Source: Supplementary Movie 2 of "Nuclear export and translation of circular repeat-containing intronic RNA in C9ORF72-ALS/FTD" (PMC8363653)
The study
The authors use single-molecule imaging to follow RNAs carrying the GGGGCC repeat expansion of C9ORF72 intron 1 (linked to ALS/FTD), and ask which RNA species serve as templates for repeat-associated non-AUG (RAN) translation.

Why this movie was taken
It is live imaging of a translation reporter transiently transfected into human U-2 OS cells; no drug or stress is mentioned for this movie. The reporter has (GGGGCC)70, SunTag epitopes without an ATG start codon and MS2 sites in the intron, and PP7 sites in exon 2. Cyan: exon (stdPCP-stdTagRFP-T). Magenta: intron (stdMCP-Halotag-CAAX-JF646, membrane-tethered so RNAs can be followed for long). Green: SunTag protein bound by scFv-sfGFP. Four panels, left to right, appear to be cyan, magenta, green and merge. Protein was imaged every 10 s and RNA every 30 s (500 ms exposure) for 15 min; the clock appears to be min:s. Scale bar 2 µm.

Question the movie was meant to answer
Where does the SunTag protein signal lie relative to the intron and exon signals, and how do these signals behave over time?

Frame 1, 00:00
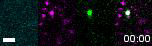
This U-2 OS cell carries a reporter in which ribosomes must start without an AUG, at or near 70 GGGGCC repeats inside an intron. Normally the spliceosome removes an intron as a lariat, which is debranched and degraded in the nucleus while the joined exons are exported. If repeat-containing RNA reaches the cytoplasm, ribosomes that initiate on it should make SunTag peptides, and scFv-sfGFP binds these as they emerge, so a bright protein spot held on an RNA suggests several nascent chains. MS2 coats mark the intron and PP7 coats mark exon 2: unspliced RNA should carry both, spliced intron only MS2, and mRNA only PP7. The CAAX anchor tethers MS2-labelled RNA to membrane, keeping single molecules in view.

At the start, one intron-bearing RNA coincides with a compact, intense SunTag spot, while the exon channel shows only diffuse coat protein there. That combination fits a spliced intron being translated in the cytoplasm, although undetected exon label or finished protein lingering on the RNA cannot be excluded from one time point. Several neighbouring intron spots lack obvious SunTag, so probably only a minority of these RNAs are active. The coming minutes will test whether protein and intron stay and move together.

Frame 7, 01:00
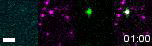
The SunTag protein stays with the intron-bearing RNA for the whole minute, as expected if the peptides are still held by ribosomes on that RNA. Both signals shift together by only about 0.2 µm; nearby intron spots shift by similar amounts, so part of this may be cell or stage drift. A free cytoplasmic mRNA would usually travel micrometres in that time, so the CAAX-anchored MS2 coats are probably holding the RNA at a membrane. Single released SunTag proteins would also diffuse away within seconds, which makes chance overlap less likely, though a protein aggregate stuck to the RNA is still possible.

SunTag brightness shows no clear trend beyond flicker. A faint exon spot appears about 1.3 µm away in the 00:30 exposure and is gone from there by 01:00, perhaps an untethered mRNA drifting past. No exon signal sits on the complex, so the spliced-intron reading holds. The bright neighbouring introns persist without SunTag. Fainter, blurred intron signals farther away change shape and position between RNA exposures, probably because those RNAs are less firmly tethered or out of focus.

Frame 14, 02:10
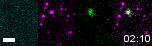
The SunTag protein remains attached to the intron-bearing RNA past two minutes. In other reporters ribosomes move at roughly 3–5 codons per second, within a reported range of 2–6 (PMC13090027), so one ribosome could cover about 400–650 codons in this time. Lasting signal therefore suggests either that new ribosomes keep starting as others finish, or that ribosomes are slow or stalled. In a closely related reporter SunTag follows the repeats (PMC10495369); if that holds here, a ribosome paused inside GGGGCC has not yet made SunTag, so slow repeats could meter the supply of ribosomes but could not themselves hold the signal. A stuck aggregate would also persist, so continued initiation is not proven.

SunTag dims, recovers and dims again within tens of seconds, so its weaker signal now is not evidence of peptide release. The protein now lies about 0.15 µm to one side of the intron, but RNA is imaged only every 30 s, so the complex may have moved since the last intron exposure.

The active intron barely moves, consistent with membrane tethering, while dimmer introns fade or reappear between RNA exposures. No exon spot appears, and the neighbouring introns remain without SunTag.

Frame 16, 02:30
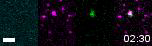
The SunTag protein and the intron-bearing RNA are moving as one complex. At 02:10 and 02:20 the protein had moved ahead of an RNA image that had not been refreshed, and the new RNA exposure now places the intron almost back under it. The separation in the last note was therefore mainly a timing lag, not peptide leaving its template.

The intron has moved about 0.4 µm since its previous exposure, while most neighbouring introns moved 0.2 µm or less. Cell or stage drift is thus unlikely to explain all of the motion. The joint step strengthens the case for a physical link, as expected for nascent chains on ribosomes, though a stuck aggregate would also travel with the RNA.

SunTag brightens and then dims within its usual flicker. Two neighbouring introns without SunTag fade sharply, probably by moving out of focus, although RNA loss is possible. The exon channel still shows no spot.

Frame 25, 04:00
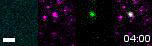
The SunTag protein remains on the intron-bearing RNA through four minutes, so this RNA still holds its peptides, but it carries less of them for about a minute. The two signals overlap in every new RNA exposure and shift together by only about 0.2 µm overall, no more than some neighbouring introns, so the larger step before 02:30 has not become sustained travel. SunTag brightens at 02:40, loses nearly half its signal within 10 s and stays low until 03:50 apart from a partial recovery at 03:20; a compact, brighter spot returns at 04:00. The intron does not dim with it, so loss of focus alone is a poor explanation. The sudden drop is too brief to separate release of finished chains from movement, but the low stretch could reflect fewer ribosomes in the SunTag sequence. The intron spot lengthens slightly and then rounds up again, perhaps from motion or a second dim RNA passing beside it.

Another faint exon streak appears about 0.7 µm from the complex in the 03:30 RNA exposure and is gone by 04:00. It could be an untethered mRNA drifting past, or noise, but it does not sit on the translating RNA, so the spliced-intron reading stands. The nearest introns still lack SunTag.

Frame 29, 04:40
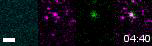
The intron-bearing RNA still holds its SunTag protein, and the two overlap at the new 04:30 RNA exposure. By 04:40 the protein sits slightly to one side, but the RNA image is then 10 s old, so this is probably timing lag again.

SunTag brightens at 04:10, then dims by 04:20 and spreads before its centre partly recovers. At the typical speeds given earlier, a ribosome adds only 30–50 codons in 10 s, about one or two SunTag epitopes, so synthesis alone is unlikely to explain the quick rise. Broadening with dimming suggests axial motion out of focus, although release of some finished chains could contribute to the fall.

A second, much fainter SunTag signal lies about 2.3 µm away, close to another intron spot at the limit of the field. It is cut off there and its overlap is rough, so it may be another active RNA, but this is only a possibility. A dimmer intron signal about 0.7 µm from the active RNA at 04:30 shows no clear SunTag of its own, and the closest bright intron shifts about 0.3 µm and also remains without it. No exon spot accompanies the complex.

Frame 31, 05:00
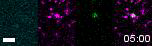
The SunTag protein remains with its intron-bearing RNA at five minutes, and the new RNA exposure confirms that the 04:40 offset was mainly timing lag: the intron has moved about 0.3 µm since 04:30 and again overlaps the protein. Neighbouring introns shift by a similar or slightly larger amount in the same direction, so the cell, its membrane or the stage probably carried them together. Unlike the step at 02:30, this motion therefore adds little independent evidence for a physical link.

SunTag weakens from 04:40 to 05:00 and reaches its lowest level so far, about 45% of its average over the first two minutes, while its intron stays within about a tenth of its opening brightness. Defocus alone fits poorly, because it should affect both signals. The RNA probably holds fewer SunTag peptides, as if finished chains have left faster than new ones appear, although bleached scFv-sfGFP could contribute.

The dimmer intron about 0.7 µm away persists and moves with the others, supporting a second tethered RNA, still without its own SunTag. The active intron looks broader, perhaps from this crowding. The faint SunTag signal at the limit of the field is still present. No exon spot appears.

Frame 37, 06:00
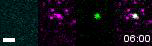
The intron-bearing RNA regains a strong SunTag signal, so the dimming at 05:00 was not a lasting loss of peptide. The protein more than doubles over a minute, with a plateau from about 05:20 to 05:50, and is compact and bright by 06:00. This is slower than the 10 s jump at 04:10, so synthesis is more plausible: at the typical speeds given earlier, each ribosome could add about 180–300 codons, or roughly 8–12 SunTag epitopes. The recovery also argues that the earlier loss was not permanent bleaching. The intron brightens by only about a sixth, partly through the dim RNA beside it, which argues against focus alone, but one rise cannot separate new initiation from existing ribosomes elongating, slow scFv binding or flicker.

The protein and intron overlap at the 05:30 and 06:00 RNA exposures. Both shift about 0.4 µm over the minute, but a neighbouring intron moves similarly, so cell, membrane or stage drift probably carries them. The intron is elongated at 06:00, perhaps because the nearby dimmer RNA now merges with it; SunTag sits toward one end. No exon spot appears, and the nearest introns still lack SunTag.

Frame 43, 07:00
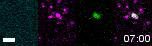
The intron-bearing RNA keeps its SunTag protein through seven minutes, and the two still overlap in the 06:30 and 07:00 RNA exposures. SunTag dims by 06:20, is strong again at 06:30–06:50, then broadens and loses peak brightness at 07:00. The recovery takes only 10 s, too fast for synthesis alone, so focus or motion probably contributes to these quick swings. Averaged over the minute, however, SunTag stays about a third brighter than in the minute before, so the rise to 06:00 was more than a flicker and still fits a larger load of nascent peptide.

The elongated intron signal resolves into a compact main spot with a dim extension, supporting a second RNA or a moving RNA rather than growth of one molecule. SunTag's broader shape at 07:00 extends the same way, so protein on that dimmer RNA cannot be excluded.

The active RNA moves only about 0.1 µm after 06:30, whereas what is probably the same neighbouring intron shifts about 0.4 µm. Tethered RNAs thus seem to move partly independently, which makes the lasting SunTag–intron overlap harder to attribute to shared drift. No exon spot joins them.

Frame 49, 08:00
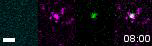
The intron-bearing RNA still carries its SunTag protein at eight minutes, and their motion again supports one complex. By 07:50 the protein sits about 0.3 µm to one side of an RNA image last refreshed at 07:30; the 08:00 exposure then finds the intron moved the same way, beneath the protein. The protein was therefore not leaving its template. A neighbouring intron also shifts by roughly 0.4–0.5 µm over the minute, so shared membrane, cell or stage movement probably accounts for much of the step.

SunTag dims and becomes streaky by 07:40, rebounds within 10 s and dims again by 08:00. A rebound this fast points to focus or motion rather than synthesis. The dimmer intron extension persists at 07:30, but SunTag there comes and goes, which weakens the case for a second translated RNA.

Several neighbouring introns fade at 07:30 and again at 08:00, probably through defocus, bleaching or movement, although RNA loss is possible. No exon spot appears.

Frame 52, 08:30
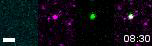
The SunTag protein stays on its intron-bearing RNA, and the pair again moves as one. The protein edges about 0.2 µm to one side by 08:20, ahead of an RNA image last refreshed at 08:00, and the 08:30 exposure finds the intron shifted the same way beneath it. This repeats the lag-then-catch-up seen at 02:30 and 08:00, so the peptides are still held by this RNA.

SunTag is weak and broken up at 08:10, partly recovers by 08:20 and is bright and compact at 08:30. The intron spot also tightens by 08:30, so refocusing or reduced motion probably explains much of the recovery; new peptide synthesis may contribute but cannot be separated from it.

The dim signals hugging the active intron have mostly cleared, which fits separate, mobile RNAs rather than one extended molecule. A nearby intron without SunTag fades sharply while another, farther away, sharpens, suggesting changes in depth or position, although bleaching or RNA loss could explain the fading. No exon spot appears.

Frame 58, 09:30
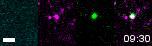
The intron-bearing RNA keeps its SunTag protein through nine and a half minutes, and the signal climbs back to its opening strength. SunTag softens slightly at 08:40–08:50, rises by about a fifth to 09:10 and stays strong to 09:30, without the deep dips seen around 07:40 and 08:10. The intron brightens only slightly. Full recovery after the low levels between 03:00 and 05:00 is hard to explain by a fixed, bleaching lump of protein and favours fresh SunTag peptide, although fresh scFv binding or steadier focus could contribute. At the typical speeds given earlier, one ribosome would cover roughly 1,700–2,900 codons since the start, so a single ordinary round of translation is increasingly unlikely. Very slow ribosomes remain possible: a related reporter took a median of 13.5 min to clear ribosomes in the GR frame, against about 5 min without repeats, although its SunTag lay before the repeats (PMC10495369).

Protein and intron shift together by about 0.2–0.3 µm, while what is probably the same farther intron moves about 0.5 µm and fades, consistent with partly independent tethering or a change in depth.

An intron about 1.1 µm away sharpens and brightens by 09:30 yet shows no SunTag, so a well-detected intron need not carry peptide. No exon spot appears.

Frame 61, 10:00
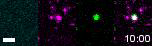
The intron-bearing RNA still holds its SunTag protein at ten minutes, and the pair has shifted together by about 0.4 µm. SunTag stays strong from 09:30 to 10:00, with only small changes in outline, and makes most of its sideways step in the last 10 s. The 10:00 RNA exposure finds the intron displaced by a similar distance in the same direction, beneath it.

Two flanking introns move the same general way, by about 0.3 and 0.5 µm, so the membrane, cell or stage probably carried all of them. This step therefore adds little independent evidence for a physical link. The absence of any SunTag decline means the peptide held on this RNA is roughly maintained, either because new initiation balances release or because ribosomes or finished protein are retained; the images cannot distinguish these.

The flanking introns still lack SunTag, and no exon spot appears, so the spliced-intron reading stands.

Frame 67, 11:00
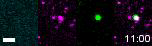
The intron-bearing RNA still holds its SunTag protein at eleven minutes, with no net loss. SunTag softens slightly around 10:50 and is compact and bright again at 11:00, within its usual flicker. After more than 60 protein exposures, a fixed set of scFv-sfGFP on a stuck aggregate might be expected to fade. Sustained brightness at or above the opening level therefore favours replenishment by new nascent chains, although the bleaching rate is unknown and fresh scFv could replace bleached copies.

Protein and intron overlap at the 10:30 and 11:00 RNA exposures, having moved together by about 0.3 µm. The closest flanking intron moves about 0.4 µm the same way, so shared membrane, cell or stage drift probably explains most of this.

Other introns change without clear SunTag: one flanking RNA dims at 10:30, another about 1.6 µm away sharpens and then blurs by 11:00, and more distant spots appear. These are probably depth changes or poorly tethered RNAs passing through. An exception may be one distant intron at the limit of the field, where a weak SunTag signal appears at 10:30–10:40; it is too brief and too close to the border to count as a second translated RNA. No exon spot joins the complex.

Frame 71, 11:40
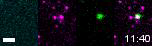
The intron-bearing RNA keeps its SunTag protein through 11:40, although the protein signal weakens by about a tenth. SunTag is steady and compact to 11:20, dims at 11:30, then broadens and steps about 0.2 µm at 11:40. The protein already sits nearly 0.2 µm from the intron centre in the fresh 11:30 exposure, so timing lag may add to its lead at 11:40 but does not explain all of it; the 12:00 exposure can test whether the two are separating. Motion or defocus probably explains the broadening; release of some finished chains could contribute, but this dip is within earlier flicker.

The 11:30 RNA exposure finds the active intron about 0.2 µm further along and somewhat dimmer, with a faint tail that may be a second RNA and may shift the apparent intron centre. The closest flanking intron moves a similar distance, so shared drift is likely, yet it brightens and still lacks SunTag. Other introns sharpen nearby while the blurred ones about 2 µm away largely disappear, consistent with depth changes or loosely tethered RNAs. No exon spot appears.

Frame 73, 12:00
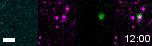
The intron-bearing RNA still holds its SunTag protein at twelve minutes. The new RNA exposure passes the test set at 11:40: the intron has moved about 0.4 µm and lies under the protein again, so the earlier lead was mainly timing lag and not peptide leaving its template. The closest flanking intron moves a similar distance the same way, while two others move only about 0.1–0.25 µm. Shared drift thus probably explains part of the step, with some independent motion of the tethered RNAs.

SunTag drops and breaks up at 11:50, then becomes more compact at 12:00 but remains dimmer than at 11:40. The active intron also looks weaker and more diffuse, whereas two neighbouring introns brighten. A small depth change or faster motion of this complex fits that pattern; release of finished chains could add to the SunTag loss, but the dip is no deeper than earlier ones. The neighbours still lack SunTag, and no exon spot appears.

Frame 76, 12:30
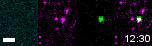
The intron-bearing RNA keeps its SunTag protein at 12:30, and recovery of both signals shows that the dip around 12:00 was not a lasting loss of peptide. SunTag becomes more compact by 12:10 and brightens through 12:30; the new RNA exposure finds the intron brighter and tighter too. This parallel recovery favours the complex returning to focus or moving less, as suggested at 12:00, although elongation by ribosomes could add some protein signal.

The protein drifts steadily, about 0.15 µm every 10 s, leading the older RNA image until the 12:30 exposure places the intron beneath it again, about 0.4 µm from its last position. Flanking introns move 0.25–0.45 µm in the same general direction, so membrane, cell or stage drift probably carries them all. The nearest flanking intron dims and another broadens while the active one sharpens, which suggests local depth differences. These neighbours still lack SunTag, and no exon spot appears.

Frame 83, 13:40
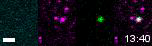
The intron-bearing RNA still holds its SunTag protein at 13:40, and the steady drift seen to 12:30 has nearly stopped. Protein and intron each end within about 0.1 µm of where they began, while one flanking intron moves roughly 0.35 µm away from them. That contrast argues against uniform stage drift here and suggests that membrane-tethered RNAs move partly independently, although a nearly stationary pair adds little new evidence for a physical link.

SunTag softens by 13:00, recovers to a strong, compact spot by 13:20–13:30, and ends about a fifth below its 12:30 level, a change still within its usual flicker. The protein sits nearly 0.2 µm to one side even at the 13:00 RNA exposure, so timing lag alone may not explain it; the intron signal is broader then, perhaps from a dim RNA close by, and the two are centred together again at 13:30.

Of the nearby introns, one blurs and another nearly disappears by 13:30, through depth change, bleaching or RNA loss. None gains SunTag, and no exon spot appears.

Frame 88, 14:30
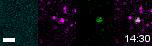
The intron-bearing RNA still holds its SunTag protein at 14:30, but carries less protein signal than at 13:40. SunTag falls sharply within 10 s by 13:50 and stays weaker and more ragged, with only partial flickers of recovery. The intron remains bright and compact at the 14:00 and 14:30 exposures, so defocus alone fits less well than it did around 12:00. Ribosomes finishing and releasing chains faster than new ones start could explain the loss; so could scFv-sfGFP bleaching or lateral jitter of the complex. Similar dips have recovered before, so this does not show that translation is ending.

The protein edges slightly to one side by 14:10, and the 14:30 RNA exposure largely restores the overlap. The pair moves only about 0.1–0.2 µm, while the nearest flanking intron moves about 0.35 µm, again suggesting partly independent tethering. A distant intron disappears and another appears nearby, probably through depth changes. Neighbouring introns still lack SunTag, and no exon spot joins the complex.

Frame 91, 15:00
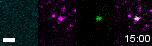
The intron-bearing RNA still holds its SunTag protein at 15:00, but with less of it than earlier. SunTag becomes compact and brighter at 14:40, weakens at 14:50 and partly recovers at 15:00. The single rebound, within 10 s, is too fast for synthesis alone and probably owes something to focus or motion. Across the last 70 s or so SunTag averages about 63% of its opening level while the intron remains bright, so the reduced level is not just one dip. Fewer nascent chains, through release outpacing initiation, therefore remain a reasonable explanation, alongside bleaching; the low stretch around 03:00–05:00 later recovered, so translation need not be ending.

The protein edges ahead of the older RNA image by 14:50, and the 15:00 exposure finds the intron about 0.4 µm along, overlapping it. The nearest flanking intron moves similarly, but others do not follow, suggesting a shared local movement of membrane.

Across 15 minutes, SunTag stays with this intron, not with an exon spot, while nearby introns lack clear protein. This supports spliced intron serving as a RAN translation template in the cytoplasm. A ribosome-blocking drug would be needed to distinguish ongoing translation from stalled chains or retained protein.

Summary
In this reporter, splicing should separate a repeat-containing intron (MS2) from the exons (PP7). An intron that escapes nuclear decay can meet cytoplasmic ribosomes, and scFv-sfGFP marks any SunTag peptides they make without an AUG. Here one intron-bearing RNA carries SunTag from 00:00 to 15:00 without an exon spot on it. The pair moves roughly 1.8 µm overall, slowly, as expected for CAAX-tethered RNA, and partly with its neighbours. When SunTag led an RNA image that had not been refreshed (02:10–02:20, 07:50, 12:20), the next exposure placed the intron beneath it (02:30, 08:00, 12:30). After the neighbours' shared drift is removed, protein and intron steps still match closely (correlation about 0.89 over 30 intervals), so they travel as one complex. SunTag flickers within 10 s, probably mostly through focus and motion, but also changes over minutes: it falls to about 45% of its opening level by 05:00, returns to or above that level at 09:00–11:20, and averages about 63% from 13:50 to 15:00. The intron stays bright through most of this, dimming clearly with SunTag only near 12:00, so a changing load of nascent peptide is probable for the slow part. Neighbouring introns come and go without clear SunTag.

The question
SunTag lies on one intron spot and not on an exon spot. Their centres are typically about 0.1 µm apart when imaged together; at 04:40 the small offset is mostly RNA timing lag, while at 11:30 and 13:00 it reaches nearly 0.2 µm without lag. Faint exon signals at 00:30 (1.3 µm away) and 03:30 (about 0.7 µm) were brief, and averaging all 31 RNA exposures shows no exon excess on the complex. The movie answers the location question clearly for this RNA. It answers only partly whether spliced intron is the template: the exon channel shows no dependable spot to prove PP7 detection here, and no drug separates active ribosomes from stalled or retained peptide. One complex also cannot show how common this is.

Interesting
First, neighbouring introns lack clear SunTag even when well detected (09:30, 12:00); only weak signals near introns at the limit of the field (about 03:50–05:50 and 10:30–11:20) hint at others. In related repeat reporters only 10–20% of RNAs were being translated, and GR-frame RNAs only about 17% of the time (PMC10495369). I am fairly confident of the difference, not its cause. Longer tracking of many RNAs, with a no-repeat control, would test this.

Second, SunTag lasts beyond one ordinary ribosome transit and recovers after falling. Ribosomes could keep initiating, move very slowly, or leave protein behind. Recovery favours new peptide over a fixed aggregate. In a related reporter SunTag follows the repeats (PMC10495369); if so here, ribosomes stalled inside GGGGCC carry no SunTag, but slow repeats could meter their arrival. Persistence is certain; its cause is open. Puromycin should release nascent chains, and harringtonine run-off would separate continued initiation from stalling.

Third, the active intron remains detectable for 15 minutes, although spliced introns are usually debranched and degraded quickly. It may persist as a lariat or circle, since some lariats that reach the cytoplasm escape the nuclear debranching enzyme (PMC8758631), or dense MS2 coating and tethering may protect it. Survival is clear; the circular form is a guess. RNase R treatment, RT-PCR across the branchpoint and altered debranching-enzyme levels would test it, alongside an untethered coat protein.

